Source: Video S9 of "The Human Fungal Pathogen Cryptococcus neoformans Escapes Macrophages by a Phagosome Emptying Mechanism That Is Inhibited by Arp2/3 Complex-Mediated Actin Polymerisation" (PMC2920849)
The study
The authors let macrophages take up the fungal pathogen Cryptococcus neoformans, film the living cells, and study host actin around the yeast-containing phagosomes and how yeast leave the cells.

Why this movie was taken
It is part of testing whether the state of the phagosome membrane is related to actin around the phagosome. The cells are RAW mouse macrophage-like cells stably expressing actin-GFP. Antibody-opsonised live yeast (by default strain ATCC90112) were added together with TRITC-dextran (70 kDa), which enters the phagosome with the yeast and serves as a probe of phagosome membrane integrity. No drug treatment is mentioned. Three panels show the same field: left, phase contrast; middle, wide-field TRITC-dextran (shown blue/cyan); right, wide-field actin-GFP (shown red to yellow, apparently an intensity colour scale). Frames are 120 s apart, so 21 frames span about 40 min if none were dropped. No clock or scale bar is visible in the two frames seen.

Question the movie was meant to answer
How do the dextran and actin-GFP signals at a yeast-containing phagosome behave over time, and is there any relation between them?

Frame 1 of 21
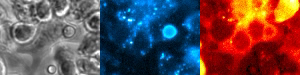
Macrophages engulf antibody-coated *Cryptococcus* through Fc receptors: actin drives the membrane around the yeast, then normally disassembles as the phagosome matures. This fungus can survive inside and later leave. Actin-GFP reports where host actin gathers, although unpolymerised actin also gives a diffuse background. The TRITC-dextran taken up with the yeast is too large to cross an intact membrane, so its retention means a sealed compartment and its sudden loss would suggest permeabilisation or opening to the outside. The experiment asks whether such a loss is linked to actin assembling around the phagosome.

At the start, one yeast sits in a dextran-loaded phagosome: the round cell in phase, about one thin dark contour wide, coincides with a bright, sharply bounded dextran disc, so the membrane appears to be holding its probe. Actin-GFP forms only a moderate rim there, no brighter than nearby cytoplasm, which could be a thin actin coat or simply cytoplasm displaced around the yeast. Two rounded bodies beside it, poor in both actin-GFP and dextran but set in the same bright cytoplasm, are probably nuclei. A larger actin-poor area farther along matches a whole rounded cell in phase, so it is more likely a neighbour that expresses little actin-GFP. Small dextran puncta mark endosomes and lysosomes that took up the probe. A second yeast-like body, lower in the field, lacks dextran and may be extracellular.

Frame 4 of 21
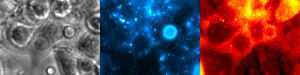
The phagosome is still holding its dextran after about six minutes, so its membrane has probably stayed sealed to the 70 kDa probe. The disc around the yeast keeps its brightness and sharp border, with no spread of dextran into the nearby cytoplasm. The actin-GFP rim stays thin and modest, and its small changes are no larger than the variation between time points, so there is no clear burst of actin assembly. This is a quiet baseline for both signals.

The host cells remain active: dextran puncta reposition around the nuclei, as expected for endosome and lysosome traffic. A diffuse dextran-rich area in the neighbouring cells shifts away, probably through cell movement rather than phagosome leakage. The rounded body below the phagosome excludes dextran and is poor in actin, which supports a nucleus. The dextran-free yeast jiggles back and forth independently of the phagosome, which favours a loose, extracellular yeast.

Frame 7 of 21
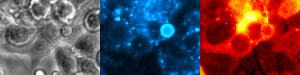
The phagosome still appears sealed at about 12 minutes: its dextran disc stays bright and sharp-edged as the yeast shifts slightly toward the adjacent rounded, actin-poor body, probably a nucleus.

The main change is in host actin-GFP away from the yeast. After modest fluctuation, the signal rises sharply within the last two minutes in the cytoplasm on the far side of that probable nucleus, while the phagosome rim stays thin and broadly unchanged. This could be a cortical ruffle or local actin assembly, but in wide-field it could also be cytoplasm piling up or an overlapping cell. A single time point cannot tell whether it will last. It is not a coat around the phagosome, and no dextran loss accompanies it.

In a neighbouring cell, dextran-loaded endosomes or lysosomes regroup along the edge of a dark, probably nuclear, area. The dextran-free yeast drifts farther, and a second round body appears beside it, supporting loose, extracellular yeast.

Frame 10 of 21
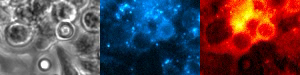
The phagosome abruptly changes state: its profile widens, its dextran begins to go, and host actin surges around the same yeast. At about 14 minutes the dextran disc is still bright and as narrow as at the start. By 16 minutes it is dimmer and about a third wider, and actin-GFP lights up the same enlarged outline, probably a shell around the compartment seen from above or below. By 18 minutes the remaining dextran forms a faint zone around the darker yeast, only a little brighter than nearby cytoplasm, while actin-GFP has receded to a ring at the edge of that zone, still wider than the earlier rim.

The membrane has probably become permeable to the 70 kDa probe, or opened. The loss is stepwise: at 16 minutes much of the probe still lies within the widened outline, so dilution in an enlarged compartment may come before leakage. In phase the yeast changes in the same interval from a faint single contour to a bright core inside a wider dark band. Neighbouring cells look unchanged, so this is not a field-wide focus shift. It fits fluid entering around the yeast, although the yeast may also have risen within the cell. It moves by less than its own width.

All these changes begin within one two-minute gap, so their order is unresolved: actin might respond to damage or stress the membrane.

The actin-rich area beyond the probable nucleus persists, so it was not a brief ruffle.

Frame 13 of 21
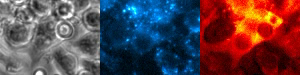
The phagosome finishes losing its dextran and does not regain it, its actin response fades, and its profile stays enlarged. By about 20 minutes the yeast's profile is darker than the nearby dextran-containing cytoplasm, and it remains so at 24 minutes. This supports real loss of the probe, whether by dilution through the cytosol or escape outside. Host cytoplasm and the probable nuclei become no brighter in dextran, so the route stays open. The loss took two to three time points. In another recording of this series, a phagosome that expels its yeast empties within a single two-minute step.

The actin-GFP ring fades over the same interval, leaving an actin-poor disc with at most a thin edge next to still-bright cytoplasm. The coat has probably depolymerised within minutes, rather than persisting as a cage. The disc it leaves is about twice as wide as the actin-poor centre before the event, and phase still shows a bright core in a broad dark band. The yeast therefore probably now lies in a roomier compartment, or higher in the cell. It remains in place, with no clear expulsion.

At 24 minutes, actin-GFP brightens sharply around a small dark hole beside the yeast. This may be a ruffle or a forming macropinosome; it has no matching dextran enrichment and is not a renewed coat around the yeast.

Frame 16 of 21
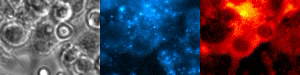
The yeast still sits in a widened compartment that holds no concentrated dextran, and the host has not built a new actin coat around it. From 24 to 30 minutes its profile stays darker than the nearby dextran-containing cytoplasm. The lasting probe loss fits permeabilisation or opening, although it cannot show whether the membrane has since resealed. A thin actin-GFP edge continues around the yeast's outer side, probably a narrow layer of host cytoplasm and cortex, so the yeast still appears to be inside the cell.

The bright actin around the small hole beside the yeast has gone by 26 minutes, which favours a short-lived ruffle; it leaves no clear dextran-filled vesicle. By 30 minutes actin-GFP has weakened near the yeast while a bright area deeper in the cell body has grown stronger, probably through cytoplasmic redistribution and changing cell thickness. Part of the weakening is not local, because the signal falls over nearly the whole field at that time point. Nearby macrophages keep moving and rounding, and dextran-loaded endosomes or lysosomes keep shifting, so the cells remain active despite the phagosome's lost contents.

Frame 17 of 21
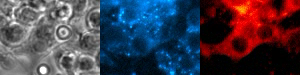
The yeast remains in a compartment without concentrated dextran, and the host still has not rebuilt an actin coat. At about 32 minutes its profile is again darker in dextran than the surrounding cytoplasm, and actin-GFP outlines it with only a thin rim, much like the cytoplasm bordering the nearby probable nucleus. That outline still favours a yeast inside the cell.

Actin-GFP falls almost everywhere at once, in this host, its neighbours and the dimmest areas alike, while dextran keeps its level. So uniform a drop is more likely a change in the recorded signal than actin disassembly in many cells together. The host's lower margin looks smoother for the same reason: its thin, weakly labelled extensions drop below what can be seen, which is not evidence of retraction.

The weakly expressing neighbour and the dextran-loaded macrophages below now show almost no actin-GFP. They were already dim, so this fits uneven reporter expression made plainer by the overall fall.

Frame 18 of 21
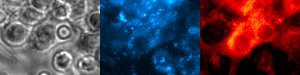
The host cell gathers actin-GFP around one probable nucleus at about 34 minutes, while the yeast's compartment regains neither a thick actin coat nor concentrated dextran. The signal recovers over nearly the whole field, including neighbours, so most of the rise simply reverses the previous fall. Against the level at 30 minutes, what stands out is a brighter arc along the far side of the nucleus farther from the yeast, signal filling in over that nucleus, and a smaller gain between it and the yeast, while the bright area deeper in the cell body is weaker. In phase, the cell body now looks rounder and more sharply bounded, so it may be contracting and thickening, with cortical actin and cytoplasm gathering at its margin.

A changed focal height or thicker cytoplasm over the nucleus could give the same filling-in, so this is not clear evidence of new polymerisation.

The yeast stays in place with only a thin actin-GFP outline, so there is no sign of expulsion. A dextran-loaded macrophage below again shows faint actin-GFP, so it expresses the reporter weakly rather than lacking it.

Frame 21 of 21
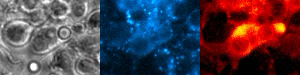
The host now gathers actin at its margin, but the yeast's compartment regains neither a distinct actin coat nor concentrated dextran by about 40 minutes. A bright actin-GFP patch beside the yeast at 36 minutes is gone by 38, when a smaller one appears at the cell's outer tip, just beyond the yeast. This second patch then enlarges into a rounded cap beside a small lobed body in phase, probably a ruffle or actin-rich protrusion, though thicker cytoplasm could contribute. It is one-sided and lacks matching dextran, so it is not a repeat of the earlier flash. Actin-GFP also brightens at the opposite margin, beyond the probable nucleus, as the host rounds.

The yeast stays in place, bordered by host actin-GFP and faint dextran on its outer side, with no visible expulsion. Its profile stands out less darkly from the cytoplasm in both signals and its outline in phase narrows slightly, so the rounding host may be spreading cytoplasm over it or the roomy compartment may be shrinking. A loose, dextran-free yeast drifts nearby.

Overall, a sealed phagosome lost its dextran once and widened, within the same few minutes as a brief actin flash. This single event supports a link between them, but cannot show which came first or whether the membrane resealed.

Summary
Macrophages engulf antibody-coated *Cryptococcus* into phagosomes, where trapped 70 kDa dextran reports whether the membrane is sealed and actin-GFP reports host actin. From 0 to 14 minutes, the yeast's phagosome held its dextran behind a thin actin rim. At about 12 minutes, actin-GFP rose elsewhere in the host, beyond a probable nucleus. Between 14 and 16 minutes, the phagosome's profile widened by about a third, its dextran began to dim, and actin-GFP flashed over the whole widened outline. By 18 minutes, dextran was only a little above the nearby cytoplasm and the actin had receded to a ring. By 20–24 minutes, that ring had faded too, probably through depolymerisation, leaving a wider actin-poor, dextran-poor profile. The compartment regained neither concentrated dextran nor a clear coat by 40 minutes. The membrane had probably become permeable or opened, but the yeast stayed in place, apparently inside the host, with no visible expulsion. Late in the movie the host rounded, and from 38 to 40 minutes a one-sided actin cap grew at its tip. The actin-GFP fall at 30–32 minutes and its recovery at 34 were field-wide, so they say little about actin in this cell.

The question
The movie answers this partly. Dextran stayed high and stable through frame 8, fell in steps across frames 9 to 11, and did not return. Actin-GFP was a thin rim before, flashed at frame 9, formed a ring at frame 10 and faded by frames 11–13. The onset of dextran loss, the widening and the flash therefore coincide within one two-minute interval, which supports a link between loss of the sealed state and transient actin assembly at the phagosome. Their order is unresolved: actin might respond to membrane damage, stress the membrane, or share a trigger with it. This is one yeast, in wide-field, without drug treatment or a membrane marker, so cause and resealing cannot be judged.

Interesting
1. The compartment widened as it lost its probe, and the yeast changed in phase from a faint contour to a bright core in a broad dark band while its neighbours did not change. Fluid may have entered by osmotic swelling, fusion with another vacuole, or opening to the medium; a yeast rising in the cell could mimic part of this. The widening is clear, its cause is not. No consistent rise in the host's diffuse dextran separates leakage into the cytosol from escape outside. Confocal stacks with a membrane marker and a cytosolic galectin reporter would test it.

2. Actin-GFP rose beyond the probable nucleus at about 12 minutes, before the phagosome changed. The host may have begun contracting, perhaps loading the phagosome, or this may be unrelated movement. The rise is clear, but its meaning is very uncertain. Faster confocal imaging with a filament-specific probe and a myosin inhibitor could test it.

3. A late actin cap grew beside the yeast without expulsion. It may be a ruffle, a bleb or an early exit attempt. I am moderately sure of local actin enrichment, but not of its purpose. Longer three-dimensional imaging with a plasma-membrane marker would distinguish these.

